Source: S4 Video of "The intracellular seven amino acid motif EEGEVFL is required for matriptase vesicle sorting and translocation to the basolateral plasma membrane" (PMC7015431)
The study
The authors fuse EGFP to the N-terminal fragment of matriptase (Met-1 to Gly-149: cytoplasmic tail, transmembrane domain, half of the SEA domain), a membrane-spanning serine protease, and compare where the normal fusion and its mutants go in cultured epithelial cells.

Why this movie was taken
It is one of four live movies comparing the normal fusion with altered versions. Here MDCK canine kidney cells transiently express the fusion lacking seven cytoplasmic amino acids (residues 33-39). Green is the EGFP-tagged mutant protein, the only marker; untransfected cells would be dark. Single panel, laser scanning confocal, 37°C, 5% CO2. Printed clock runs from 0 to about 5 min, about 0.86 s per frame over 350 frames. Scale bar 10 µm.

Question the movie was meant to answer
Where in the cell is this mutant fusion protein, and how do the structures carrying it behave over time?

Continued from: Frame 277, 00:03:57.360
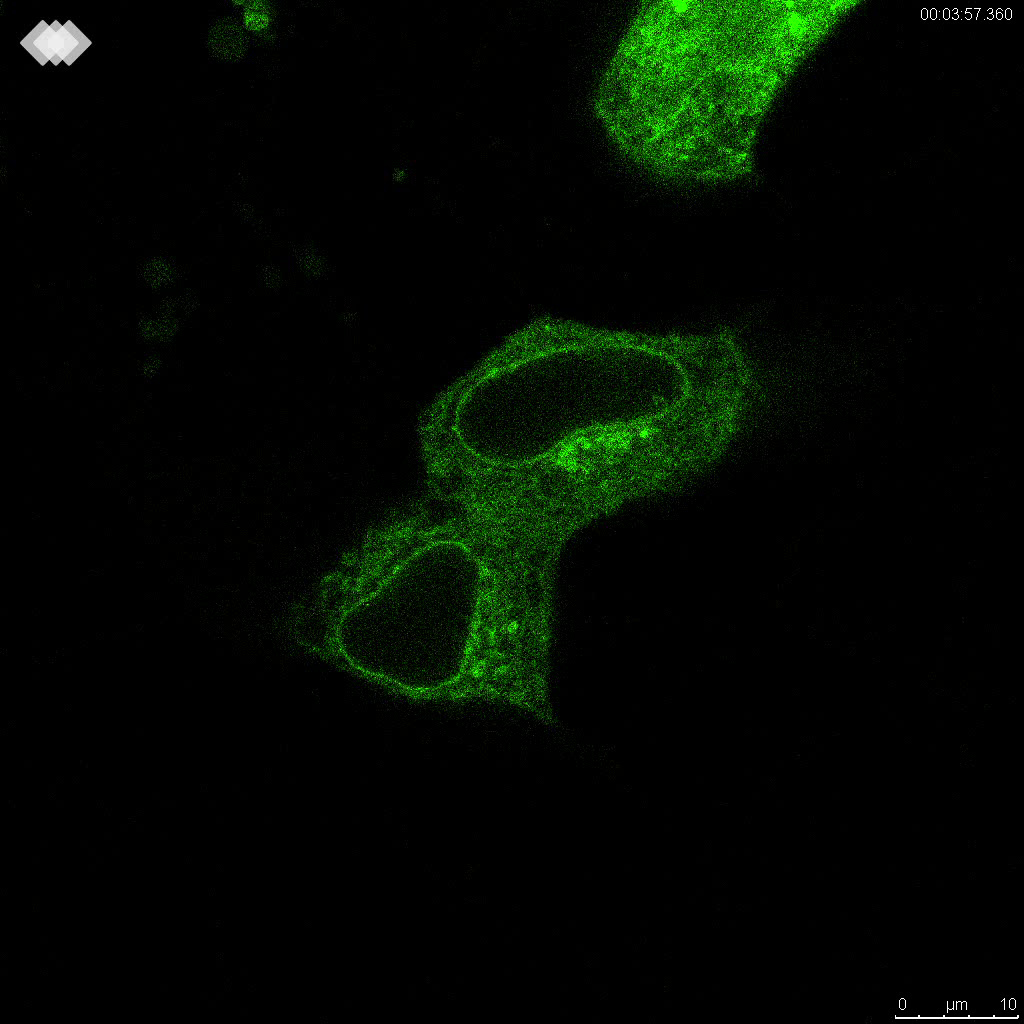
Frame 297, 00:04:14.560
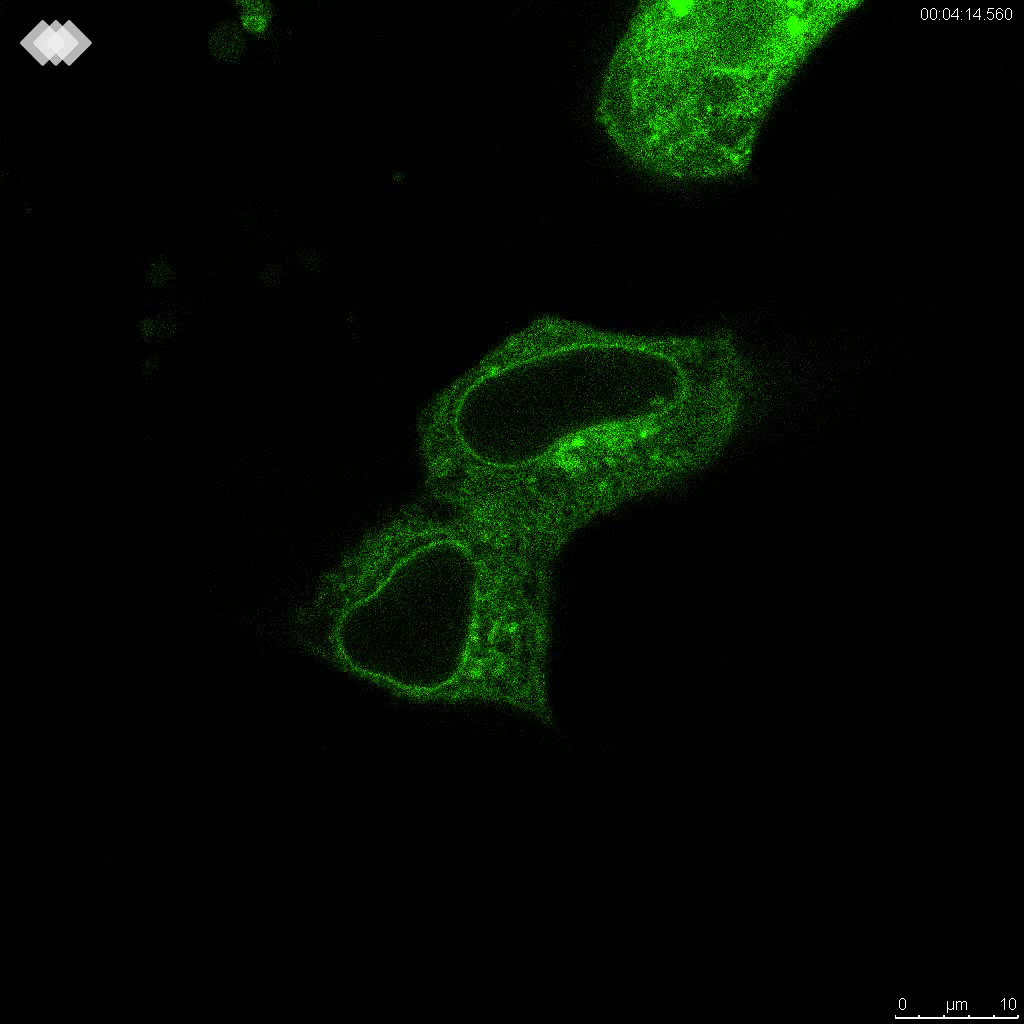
The mutant fusion stays in the ER and nuclear envelope over these 17 s, while the membranes in the upper nucleus's concavity brighten close to the envelope. The C-shaped strand stays in view as its upper end becomes the brightest point, and by 4 min 14 s a compact body sits there against the concave envelope, with a broader clump just outside it. The long-lived body may have slid just under 1 µm along the envelope to this place, or the end of the strand may have brightened beside it; I can't separate these. Either way the shift is small and local, which fits anchored Golgi elements or clustered vesicles. The punctum at the patch's far end dims somewhat but barely moves.

Beside the lower nucleus, the punctum about 3 µm from the envelope still holds its position, strengthening the case for tethering. The rimmed compartments on that nucleus's outer side blur into finer ER mesh, while small dark spaces reappear near the strongly expressing cell's tip, probably through a small focus shift. Both central nuclear profiles keep nearly the same size. The intranuclear spot persists throughout, as expected of a stable envelope infolding. No long run or continuous surface line appears.

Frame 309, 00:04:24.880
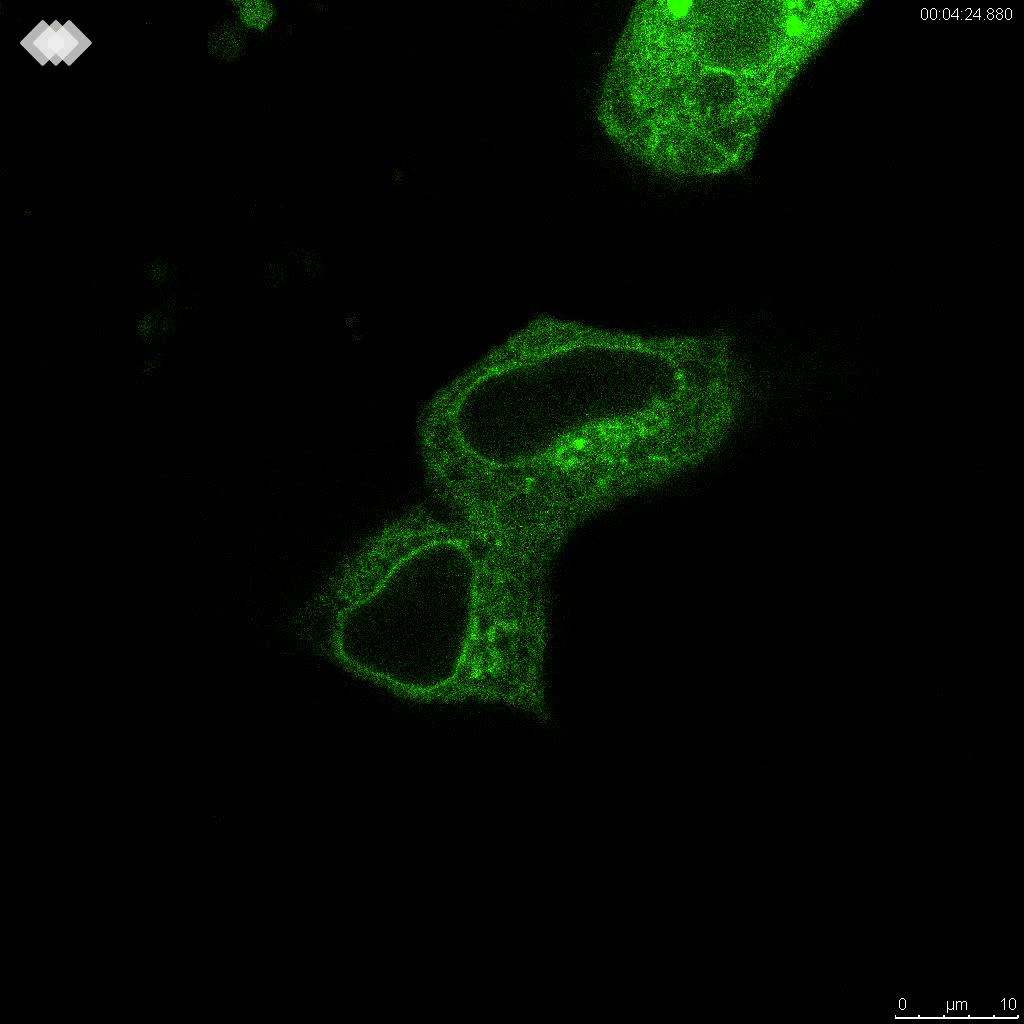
The mutant fusion stays in the ER and nuclear envelope over these 10 s, while one membrane body in the upper nucleus's concavity holds together. The compact body beside the envelope rounds up by about 4 min 20 s and drifts by less than 0.5 µm, as the clumps around it become less distinct. This fits an anchored Golgi element or organelle, though it could also be the same structure cut at another height.

At the nucleus's far end, the infolding blends back into an uneven rim. A separate punctum, about 2–3 µm along the envelope, is distinct by about 4 min 21 s and then stays put. It could be a carrier entering the section or another envelope fold.

The strongly expressing cell's nuclear profile and the roughly 3 µm dark compartment beneath it reappear together, so focus has probably shifted again. Beside the lower nucleus, the long-held punctum is again replaced by a short, curved strand, perhaps for the same reason. No long run or continuous surface line appears.

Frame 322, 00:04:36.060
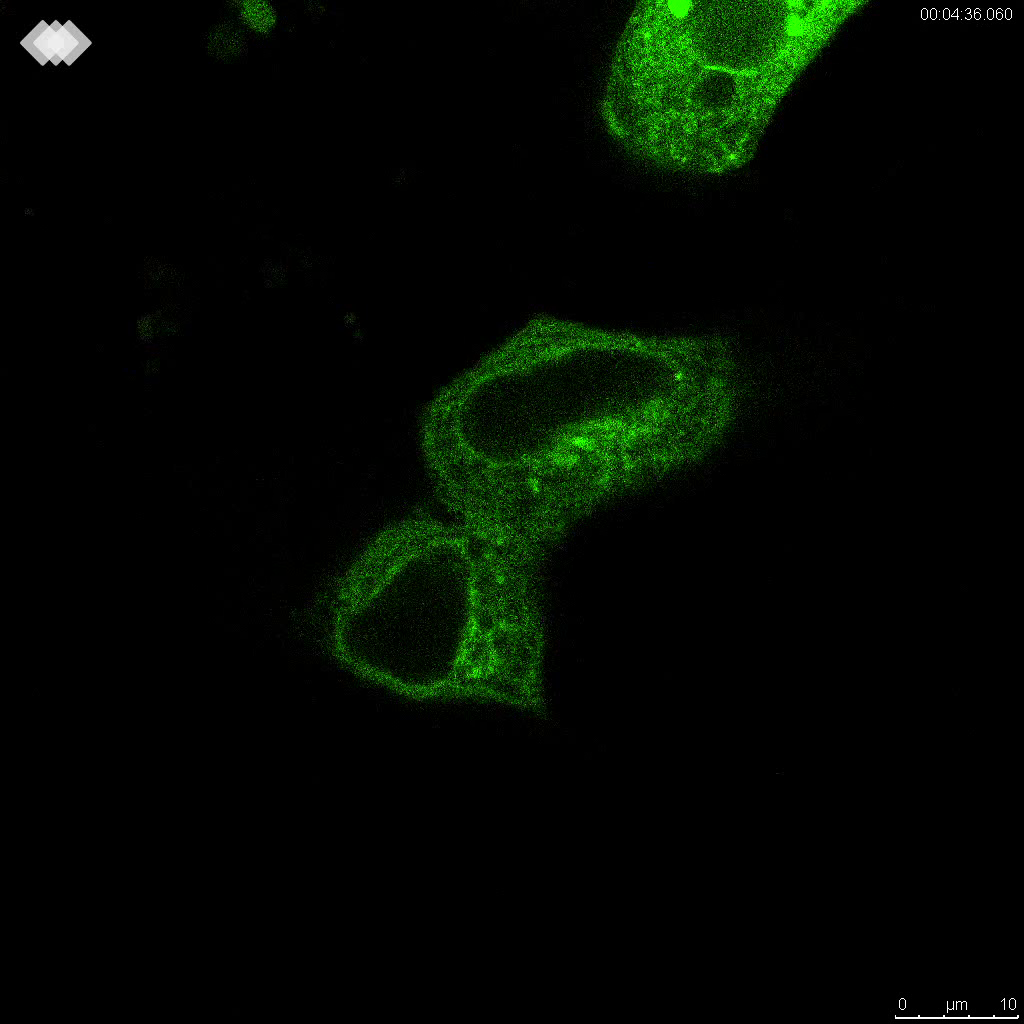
The mutant fusion stays in the ER and nuclear envelope over these 11 s, while the compact body in the upper nucleus's concavity lengthens without leaving its place. It stays round until about 4 min 32 s, then looks like a short streak along the envelope as the neighbouring clump broadens. A Golgi element stretching or merging would look like this, but so would the same body cut at a different height, and the height is clearly changing: the upper nucleus's profile shrinks by roughly 15–20% and the lower one's by about 10%.

At the nucleus's far end, the punctum beside the envelope brightens from about 4 min 30 s without moving, even as the rim blurs. That favours a discrete, tethered organelle over an envelope fold, though it doesn't settle it. The small strand outside the concavity patch also holds its place.

Beside the lower nucleus, the curved strand gives way to mesh around small dark compartments as that nucleus's rim softens, as expected when the section leaves the strand's level. No long run or continuous surface line appears.

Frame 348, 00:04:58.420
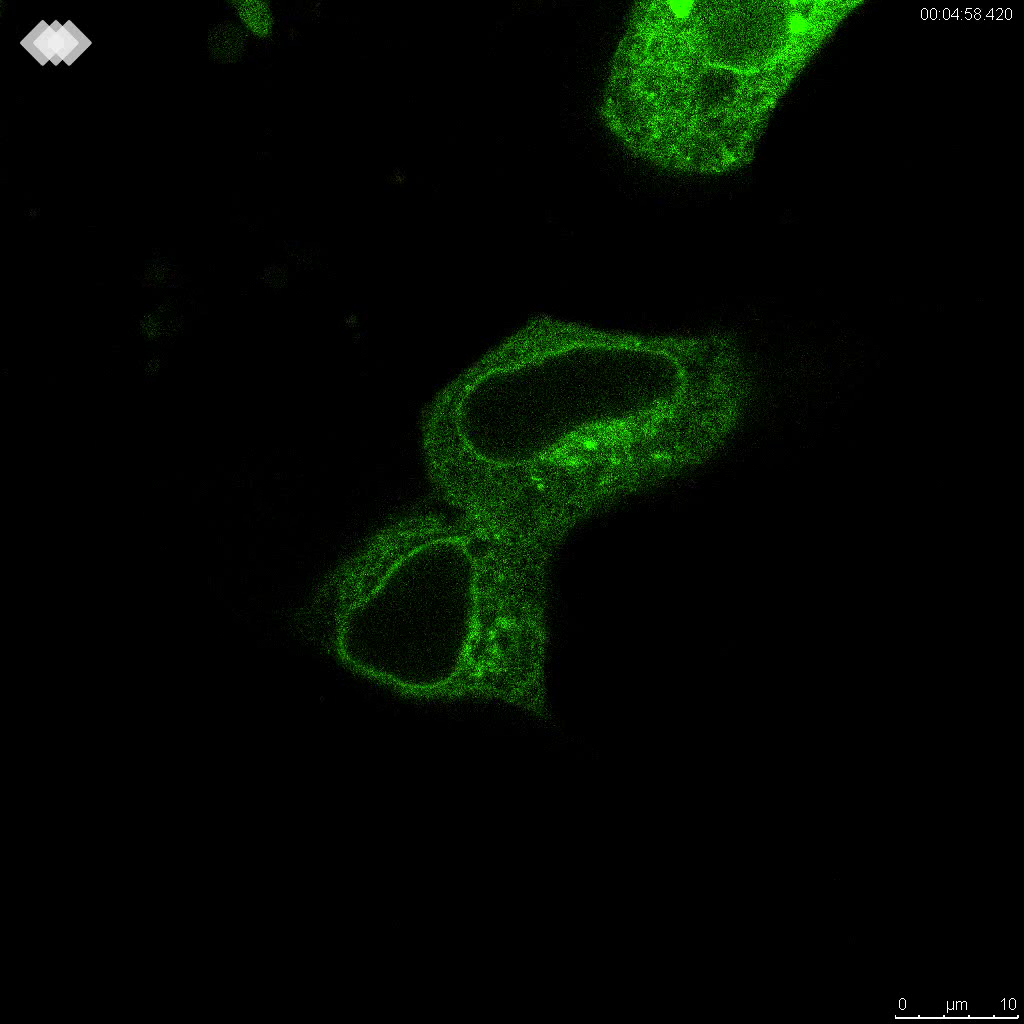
The mutant fusion ends the movie where it began, mainly in the ER and nuclear envelope, and the body in the upper nucleus's concavity is still there. It never disappears: it shifts by less than 1 µm and turns from a streak into a more compact form beside elongated clumps along the envelope. This suggests an anchored Golgi element or organelle that was tilted, reshaped or cut at another height.

The far-end punctum dims into the rim without moving as both envelopes sharpen. It could be an organelle leaving the section or an envelope fold; the two remain equally possible. The strongly expressing cell's dark compartment also becomes less distinct, as expected of the same shift.

Over five minutes, similar views of the nuclei, the dark compartments and the concavity patch have come back about every 80 s, in separate cells at once. Much of the apparent regrouping is therefore one fairly stable structure seen at changing heights, with slower real change beneath it. The resolved carriers mostly jostle in place, and no surface line forms. This fits poor ER exit, but this movie alone can't separate the deletion's effect from overexpression or slow export.

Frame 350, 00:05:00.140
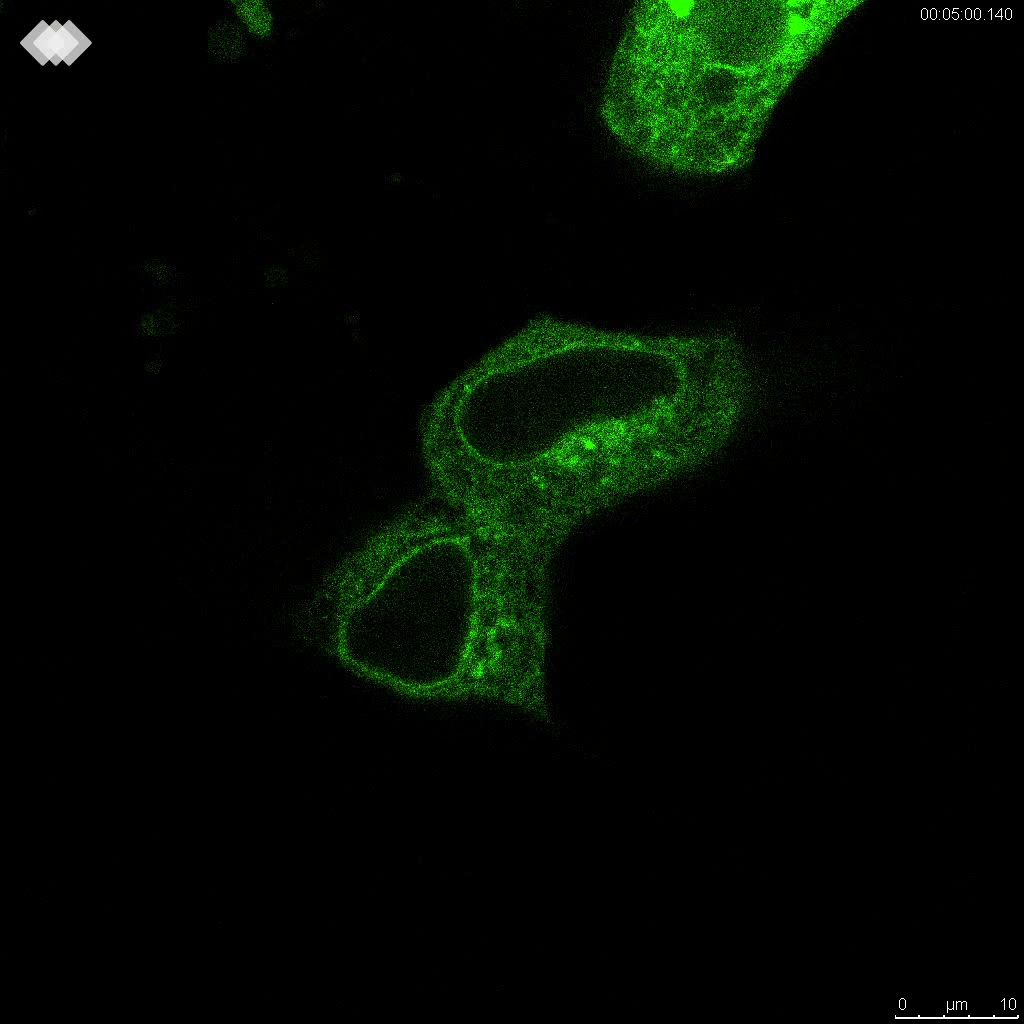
The mutant fusion's distribution does not change over these last 1.7 s: the ER mesh and both nuclear envelopes still hold most of it, and no continuous surface line forms. In the upper nucleus's concavity, the compact body keeps its place while the neighbouring clump looks slightly more separate, and the small strand outside the patch dims without travelling. That again fits anchored Golgi elements or organelles, although changes this small and brief could come from noise or sectioning height.

The strongly expressing cell's ER looks coarser around small dark spaces, and the far end of the upper nuclear rim becomes uneven where the infolding lay. Both probably reflect a slight focus shift, since a network-wide rearrangement in under 2 s is unlikely. The closing seconds therefore leave poor ER exit the favoured reading, still untested against the normal fusion here.

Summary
The cells insert this type II membrane fusion into the ER, and throughout the five minutes most of it stays there. It outlines both central nuclei as thin envelope rims and fills the surrounding cytoplasmic mesh from 0 to 5 min 0 s, while no continuous surface line forms. Normally, from other work, matriptase moves on to the plasma membrane, basolaterally in epithelia [PMC13631575].

A smaller share occupies bright membranes in the upper nucleus's concavity, probably Golgi or clustered vesicles. These stay in place. They seem to regroup, but similar views return about every 80 s, together with the nuclei and dark compartments of separate cells, so the optical section is swinging up and down through a fairly stable structure. At one height it is a V- or C-shaped strand with a second cluster beside it (about 1 min 20 s, 2 min 36 s, 3 min 57 s). At the other it is one or two compact bodies (about 2 min, 3 min 25 s, 4 min 25 s). A punctum 3 µm from the lower nucleus stands out at the same site in the first seconds and again near 1 min 20 s, 2 min 36 s and 4 min. Slower real change continues underneath, with shifts of 1 µm or less.

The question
The movie partly answers it. Location is fairly clear: the mutant fusion sits mainly in the ER and nuclear envelope, with a brighter juxtanuclear share and scattered puncta, from 0 to 5 min 0 s. The envelope rims, dark nuclear interiors and an edge no brighter than the cytoplasm beneath it are the best evidence. In the study's companion movie of the normal fusion, the label instead draws a bright line along the cell surface and fills many round, bright vesicles, with no nuclear rim standing out.

Behaviour is less clear. Bright structures here typically move about 0.2 µm in 9 s and I found no convincing directed run; in the normal-fusion movie the vesicles move about 0.3 µm, with occasional runs of 2–3 µm. A thin section whose height keeps changing cannot follow carriers that leave it. Without Golgi, endosome or surface markers, their identities remain guesses. Poor ER exit fits, but slow export and overexpression remain possible.

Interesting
1. The upper nucleus contains a spot about 1 µm inside its envelope that keeps its place for most of the movie. It is joined to the rim as a lobe at about 42 s and 2 min, and stands free, sometimes as a ring, at 1 min 10 s, 2 min 36 s and 3 min 57 s, as the section height alternates. It is probably an envelope infolding carrying ER membrane inward (fairly sure); tubular infoldings holding ER membrane proteins are known [PMC9243388]. Z-stacks with lamin and lumenal ER markers would test this.

2. The bright concavity patch keeps a strand, a cluster and compact bodies. If it is Golgi, some mutant fusion escapes the ER, so the deletion would slow export rather than block it, or the block may come later (low to moderate confidence). Test with GM130 and a trans-Golgi marker, Endo H sensitivity if the fragment is glycosylated, bleaching of the patch to see whether ER supplies it, and z-stacks at each time point.

3. The strongly expressing cell shows a rimmed dark space about 3 µm wide, with smaller ones near the lower nucleus. They return at the same places each time the section reaches their height, so they are lasting compartments: vacuoles, or ER wrapped around lysosomes or lipid droplets, perhaps stress-related (low confidence). Test with organelle dyes, BiP staining and graded expression.

